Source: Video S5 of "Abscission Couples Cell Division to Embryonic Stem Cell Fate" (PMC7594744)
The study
The authors use cultured mouse embryonic stem (ES) cells to ask whether cell division, and in particular the final separation of sister cells, is related to exit from naive pluripotency. Exit is triggered by removing 2i/LIF from the medium.

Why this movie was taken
It shows the laser ablation procedure. Cells on laminin were labelled with 20 nM SIR-tubulin, a live microtubule dye, and a tubulin bridge joining two cells was targeted with a 760 nm pulsed laser about 5 h after 2i/LIF removal. There are two panels, described as two ablation examples. The left is SIR-tubulin in inverted contrast (darker means more signal). The right panel's channel is not stated; it looks like transmitted light, which the authors also used to locate the bridge and midbody. Single confocal plane, one picture every 3.1 s; no clock is printed and the moment of ablation is not marked. Scale bars 5 µm.

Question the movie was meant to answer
What happens to the bridge, and to the midbody on it, when the laser is applied?

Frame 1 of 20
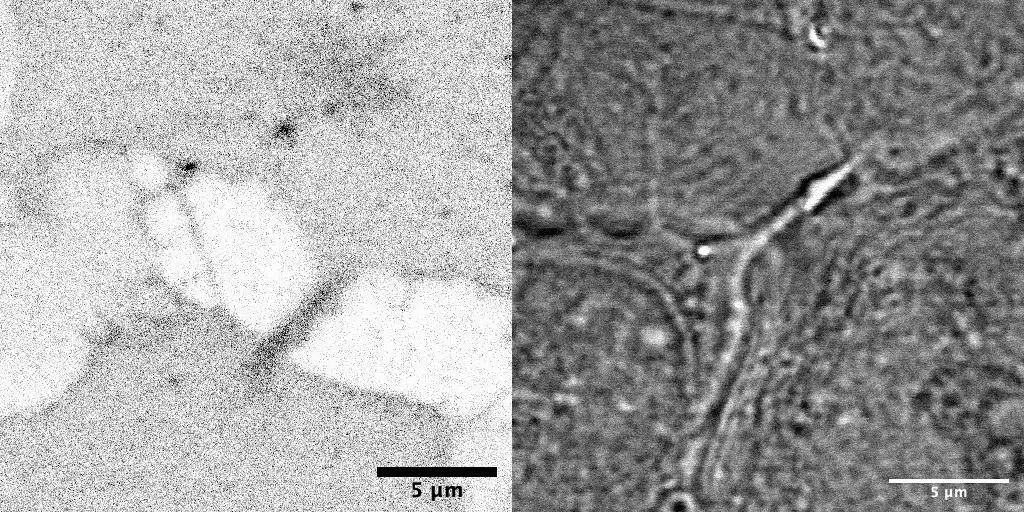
Pairs of sister mouse ES cells that have divided but not fully separated are still joined by a cytoplasmic bridge. After the cleavage furrow closes, antiparallel microtubules left from the spindle are packed into this bridge around the midbody, a dense protein disc at its centre. In other animal cells, the midbody recruits ESCRT-III, which constricts the membrane beside it while spastin severs the microtubules, completing abscission. Until then the bridge links the sisters. The laser offers a way to break that link on demand, so the authors can ask whether separation itself matters for exit from naive pluripotency, about 5 h after 2i/LIF removal.

At the start the link looks intact. In the SIR-tubulin example, a microtubule-rich band about 5 µm long and 1 µm wide runs unbroken between two cell bodies, flanked by nearly dye-free spaces that are probably gaps between cells. No midbody is distinct on it. A much fainter strand crosses the neighbouring gap, perhaps a thin protrusion, and two compact tubulin foci near the upper cell's edge could be centrosomes or midbody remnants. In the second example, flattened cells meet along a narrow refractile line with a spindle-shaped swelling, possibly the midbody region, although transmitted light alone cannot distinguish a bridge from a cell border. Neither example shows damage yet.

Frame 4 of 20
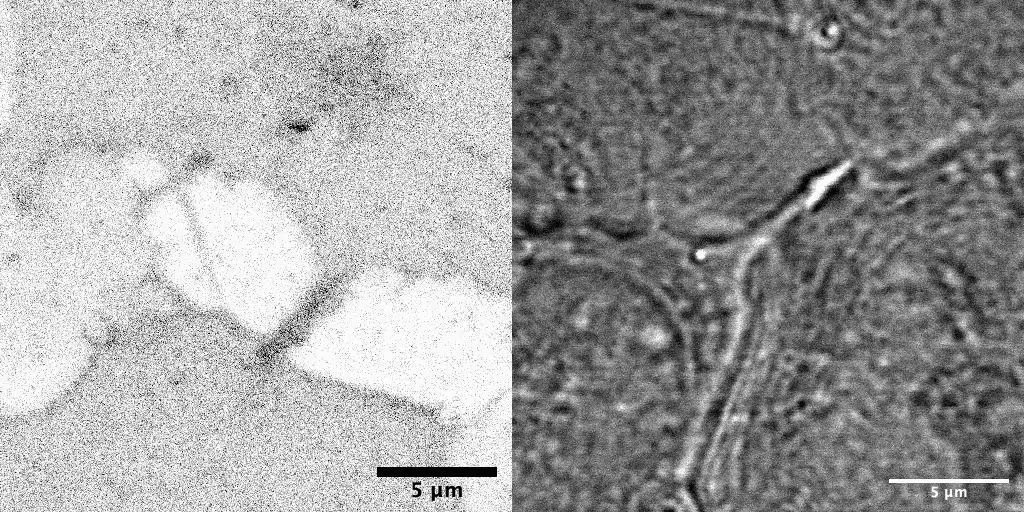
The sisters remain joined over these roughly 9 s, with no sign of laser damage. In the SIR-tubulin example the microtubule band still runs unbroken between the two cell bodies, with no gap, thinning or recoil. That stability fits the tightly bundled, long-lived microtubules known from other intercellular bridges, and gives a baseline: a break within a frame or two would stand out against it. The fainter strand across the neighbouring gap also persists.

The two tubulin foci are less settled. Both shift by about half a micrometre while the gap edges hold nearly still; one becomes elongated and the one at the gap edge fades, probably by leaving this single focal plane. Such mobility leaves open small dye-laden vesicles as well as centrosomes or midbody remnants.

In the transmitted-light example, cytoplasmic granules and fine texture rearrange, as in living cells, but the refractile junction and its spindle-shaped swelling stay intact.

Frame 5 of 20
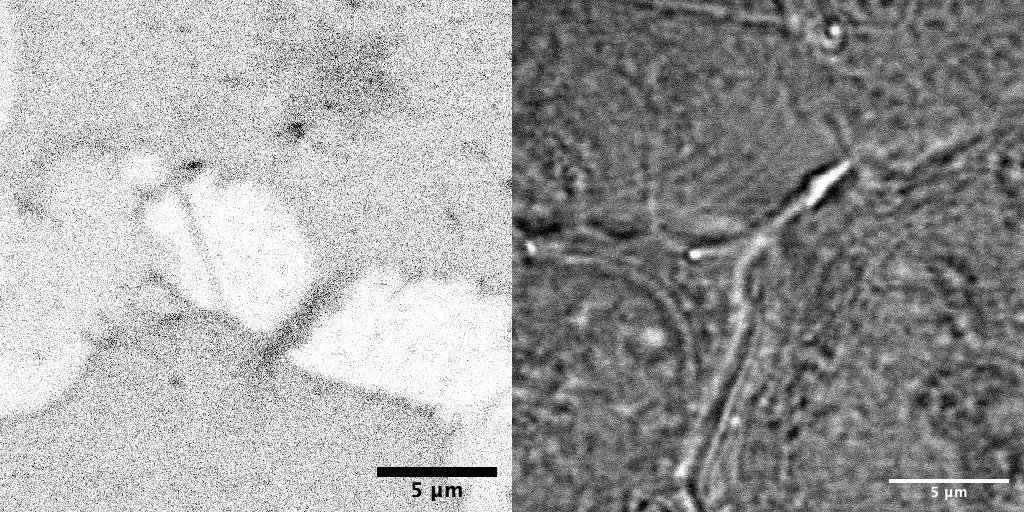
The bridge still holds about 3 s later, and neither example shows a laser cut. In the SIR-tubulin example the microtubule band spans the two cell bodies without a break or recoil, and the faint strand across the neighbouring gap also persists.

The moving parts are the small tubulin foci in the upper cell. The one at the gap edge, which had faded, is compact and strongly labelled again, while the elongated one has rounded up. Recovery this fast supports the earlier reading that the focus drifted out of the focal plane rather than disassembled. Small bodies jostled or carried through the cytoplasm, such as dye-laden vesicles, would probably behave this way, though a wobbling centrosome is not excluded.

In the transmitted-light example a small refractile granule beside the junction shifts and lengthens, consistent with ordinary organelle motion, while the junction and its spindle-shaped swelling keep their form.

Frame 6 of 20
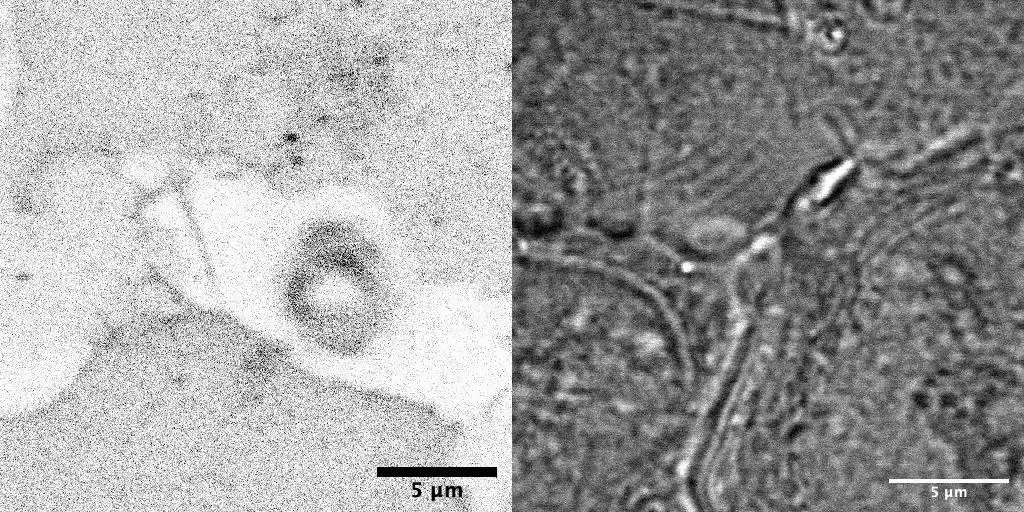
The laser has evidently struck in both examples within this one 3 s interval. In the SIR-tubulin example the microtubule band is severed, far faster than natural abscission. The upper cell's margin sits about 3 µm farther back, the two gaps have merged, and only a diffuse tubulin patch, probably the bridge stump, remains at the lower cell's edge. Retreat that fast could be release of tension, although local destruction of cytoplasm would also move the margin.

Where the bridge met the upper cell there is now a hollow body about 4.5 by 5.5 µm. It need not be tubulin: Video S6 of the same study, which follows ablated cells, shows a stationary ring of about 4.5 µm in a separate fluorescence channel, so fluorescent laser-burnt material is a strong candidate. A swollen bridge fragment or cytoplasm around a bubble is also possible. No midbody can be identified. The faint neighbouring strand survives.

In the transmitted-light example the strand beside the swelling breaks up into a gap with a refractile bead at each end, spanned only by a thin line. The swelling shortens from about 2.6 to 2.3 µm and slides away from the gap, and the upper cell's margin bows out by about half a micrometre, as expected if a taut link was damaged. The rest of the field does not jump, so this is not a focus change. If the swelling is the midbody, the hit fell beside it.

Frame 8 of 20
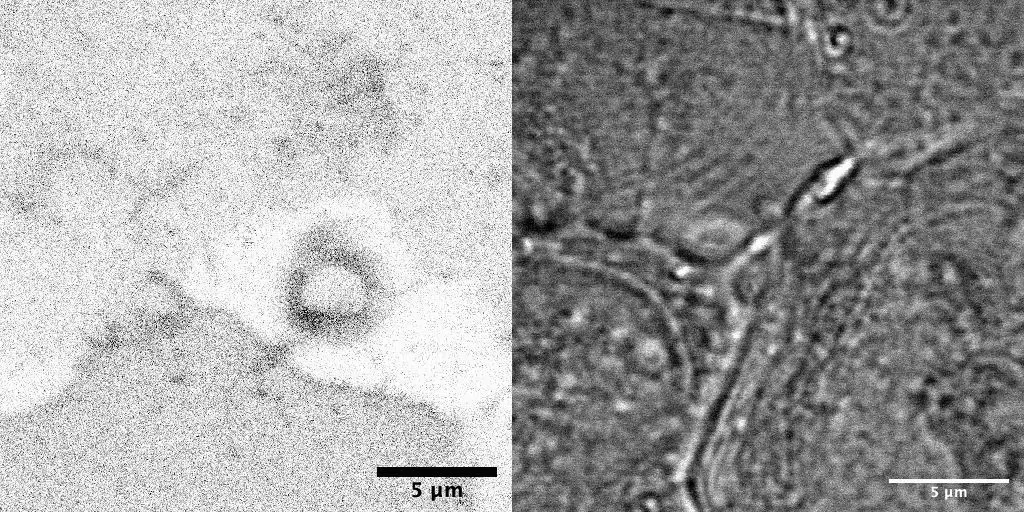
The sisters stay disconnected in this plane about 6 s after the cut: no microtubule band re-forms, and the tubulin stump at the lower cell's edge is still present but beginning to fade. The hollow body contracts, its lower tip shortens, and its strongest signal shifts from the upper wall to the lower wall, as heated debris, a bubble or an injured fragment might settle.

The upper cell also responds. Its tubulin signal falls by about a fifth to a quarter in two frames, against only a few per cent in the lower cell, its foci blur, and cytoplasm encroaches on the gap from the left while the neighbouring strand dims. All of this could come from the injured cell shifting through the focal plane; loss of microtubules or dye through a wounded membrane would also lower the signal, so the damage may not be strictly local.

The transmitted-light link remains damaged. The gap in its strand persists, a small rounded body appears beside it, probably a membrane bleb or shed vesicle, and the swelling shortens further to about 2.1 µm. The upper cell's margin creeps about 0.3 µm towards its neighbour. A thin line still spans the gap, so the link is weakened without being clearly parted.

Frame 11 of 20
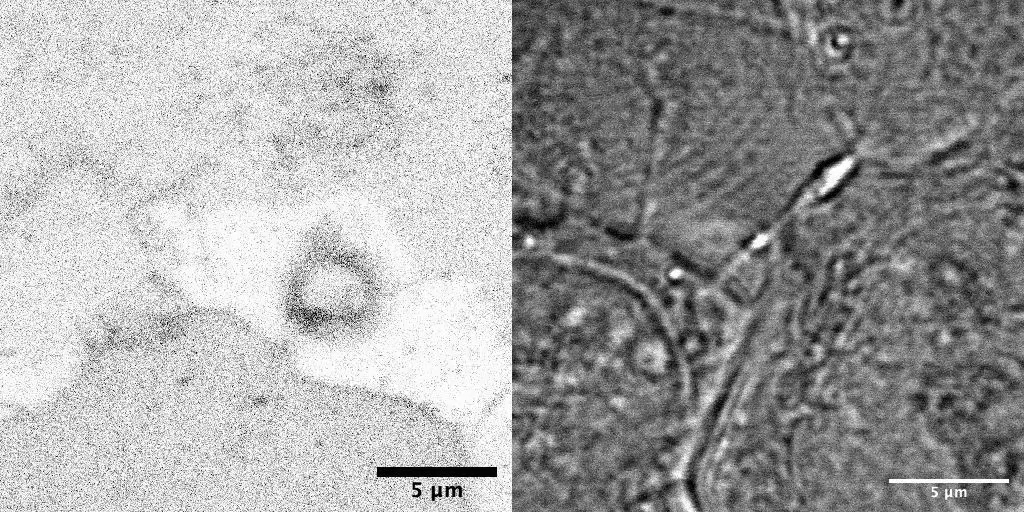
The sisters have stayed separated for about 15 s, so the cut is not quickly reversed in this plane. No SIR-tubulin band regrows, and the tubulin patch beneath the hollow body, the best candidate for the bridge stump, fades to the level of the surrounding cytoplasm, while a broader patch farther along the lower cell's edge persists. Newly cut microtubule plus ends often depolymerise in other cells, so this could be stump disassembly, though drift out of plane is possible.

The hollow body changes little, with its ridge at a nearly constant radius and its lower wall strongest. This fits fixed burnt material or a sealed fragment, but does not exclude a gas bubble: laser-made bubbles last tens of seconds in protein-rich saline [PMC9643501]. The upper cell's cytoplasm withdraws again from the gap, whereas its lowered tubulin signal does not recover.

In the transmitted-light example the small body beside the cut site disappears and the thin thread straightens between the swelling and the bead on the far side of the gap. The swelling shortens only slightly more, and the upper cell's margin creeps on by about 0.3 µm. A damaged but still load-bearing thread would explain why the link holds without full recoil. The outline below it becomes angular as the cell borders rearrange.

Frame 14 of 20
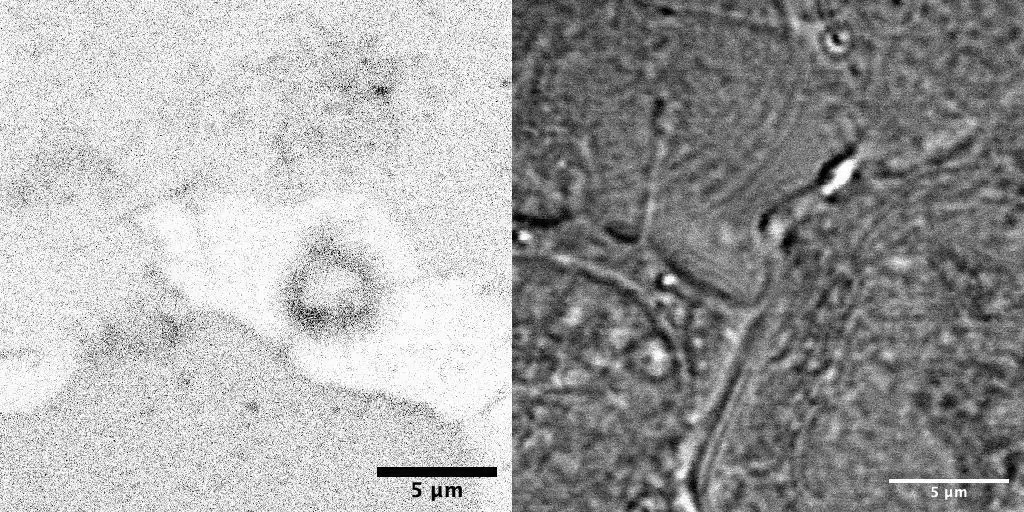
The damaged link in the second example now gives way, about 25 s after the first sign of laser injury. Over the first 6 s, the oblique line closing off the angular outline fades, and the upper cell's edge becomes one smooth rounded corner, probably a thin lobe spreading or a membrane fold leaving focus. The bead at the far end of the thread is displaced by about 0.6 µm as its attachment to the cell border is remodelled.

Within the last 3 s, the bead is replaced by a kinked, two-lobed structure about 0.7 µm away, on the side towards the swelling, and the line beside it bends. A weakened thread that tears from its anchorage and goes slack would explain the speed and confinement. The creeping upper cell could have supplied the last pull. A second laser pulse, or a sudden membrane bleb, is possible because the pulses are unmarked. The swelling remains attached to the slack line, so if it is the midbody it keeps this piece of bridge. Full severing is not yet shown.

In the SIR-tubulin example, the hollow body is stable and no microtubule band returns, so the sisters stay separated in this plane.

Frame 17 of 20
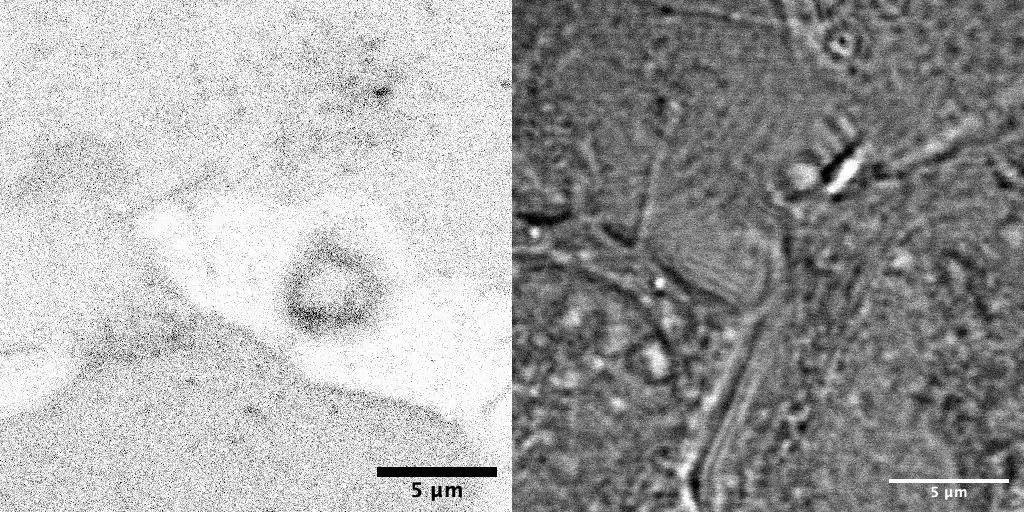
The second example's link now comes apart beside the swelling. The kinked structure rounds up into a smooth body about 1 µm wide and moves roughly 2.5 µm to lie against the swelling, while the line that joined them is lost. Nearly all of this travel, about 2.4 µm, occurs in the first 6 s, and it then slows, as when a taut strand is released and recoils against viscous drag. This is a delayed rupture: the strand was first damaged more than 25 s earlier and had held by a thread. The rounded body is probably the membrane-enclosed free end, swollen or resealed, although a detached bleb is possible. A faint thread still reaches toward the cell corner, so complete severing is not certain.

The swelling barely moves and keeps its link on the far side. If it is the midbody, it survived an off-centre break and stays with one sister.

In the SIR-tubulin example, about 34 s after the cut, the hollow body persists and no microtubule band returns, so the sisters remain separated in this plane.

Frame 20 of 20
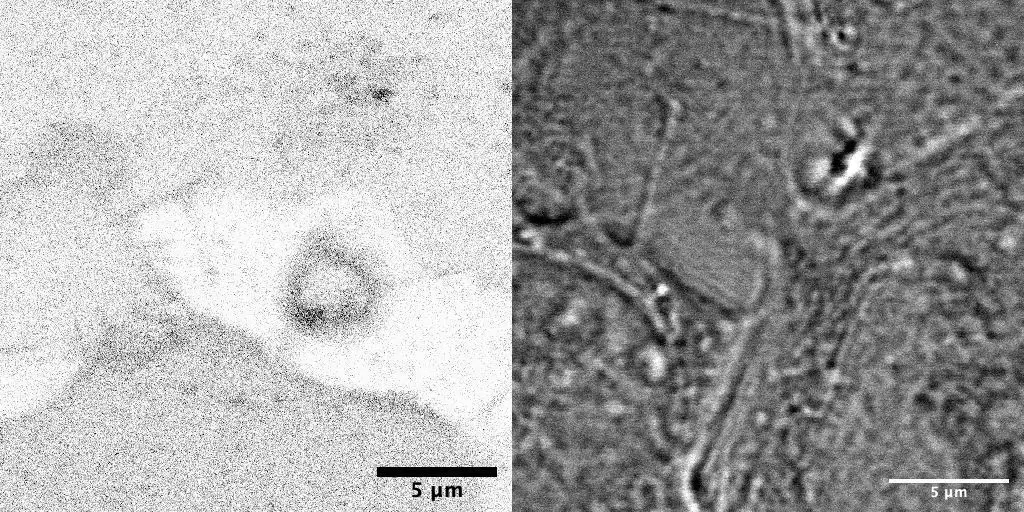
The cut end in the second example finishes its recoil and is gathered against the swelling. The rounded body sways slightly away and back over the first 6 s, then in the last 3 s it and the swelling become one compact cluster, cupped by a smooth curved border that probably marks a cell edge. The faint thread toward the cell corner is no longer seen, which strengthens the case for full severing, although a thread leaving focus would look similar. The swelling loses its bar-like form, so it has probably tilted or slackened as tension fell. The strand on its far side remains but joins it less distinctly. If the swelling is the midbody, it outlasts the cut and stays at one cell's surface; engulfment is not shown.

In the SIR-tubulin example, the hollow body is essentially unchanged and no microtubule band returns about 43 s after the cut. The sisters therefore stay separated in this plane, but the movie is too short to show any effect on cell fate.

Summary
Sister ES cells that have divided but not completed abscission stay joined by a bridge of bundled microtubules around a midbody. Here the laser appears to break that link mechanically, and both examples first change between about 12 and 16 s (frames 5 to 6).

In the SIR-tubulin example, the bundle spans the cells until then and is lost in one frame. The upper cell's edge retreats about 3 µm and a hollow body appears at the upper end of the bridge. Over the next 6 s the upper cell's tubulin signal drops and stays low, while the lower cell's barely falls. The probable stump fades by about 31 s. No bundle returns through about 59 s, so the sisters remain separated in this plane.

In the transmitted-light example, the strand beside the swelling breaks up, the swelling shortens from about 2.6 to 2.3 µm, and the neighbouring cell margin starts to bow out. A thin thread holds for about 25 s. It kinks at about 40 s and gives way; its end rounds up and moves about 2.5 µm to the swelling by about 50 s. By about 59 s they form one cluster. This resembles damage followed by delayed rupture and recoil, although no label confirms it.

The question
The movie answers partly. Bridge severing is clear in the SIR-tubulin example: the microtubule bundle in frame 5 is gone in frame 6 and absent through frame 20. In the second example the strand is damaged in frame 6 but parts only in frames 14 to 17. Laser action is inferred from the speed, confinement and shared timing, because the pulse is unmarked; a second pulse near frame 14 cannot be excluded.

The midbody's fate is less clear. No midbody can be identified in the SIR-tubulin example, so it may have been destroyed, hidden or out of plane. In the second, the break lies beside a swelling that may be the midbody. The swelling persists, takes up the recoiling end and remains at a cell edge in frame 20. This suggests that a cut beside the midbody can leave it with one side, but its identity and complete severing are unproven.

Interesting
1. The hollow body shrinks slightly, then holds at about 4 µm for the rest of the movie. In Video S6 of the same study, a stationary ring of about 4.5 µm in a different fluorescence channel persists among ablated cells while they move. Laser-burnt, autofluorescent material is therefore my leading guess (moderate confidence), ahead of a swollen bridge fragment; a protein-coated gas bubble is possible too, since these last tens of seconds [PMC9643501]. Imaging the ring in an unused channel, or in cells without SIR-tubulin, would decide.

2. The second link fails in two steps: partial damage, then rupture about 25 s later with fast, slowing recoil. This suggests that a bridge under tension can hold by a thread (moderate confidence). HeLa bridges carry about 1 nN, and cutting one side of the midbody prompts ESCRT-III-dependent abscission on the other about 25 minutes later [PMC9730121]. If ES cells behave alike, an off-centre cut could also hasten release of the midbody. Membrane and MKLP1 labels followed for an hour, with myosin inhibition and a marked pulse, would test this.

3. The upper cell alone loses about 30% of its tubulin signal within two frames of the cut and does not recover it. The neighbouring strand and the gap also dim or narrow, but partly return by frame 16. The transient part is probably a focus shift; the lasting loss could be microtubule or dye loss through a wound (low confidence). Volumetric imaging with off-bridge ablation controls would show whether a later fate change could come from injury instead of separation.

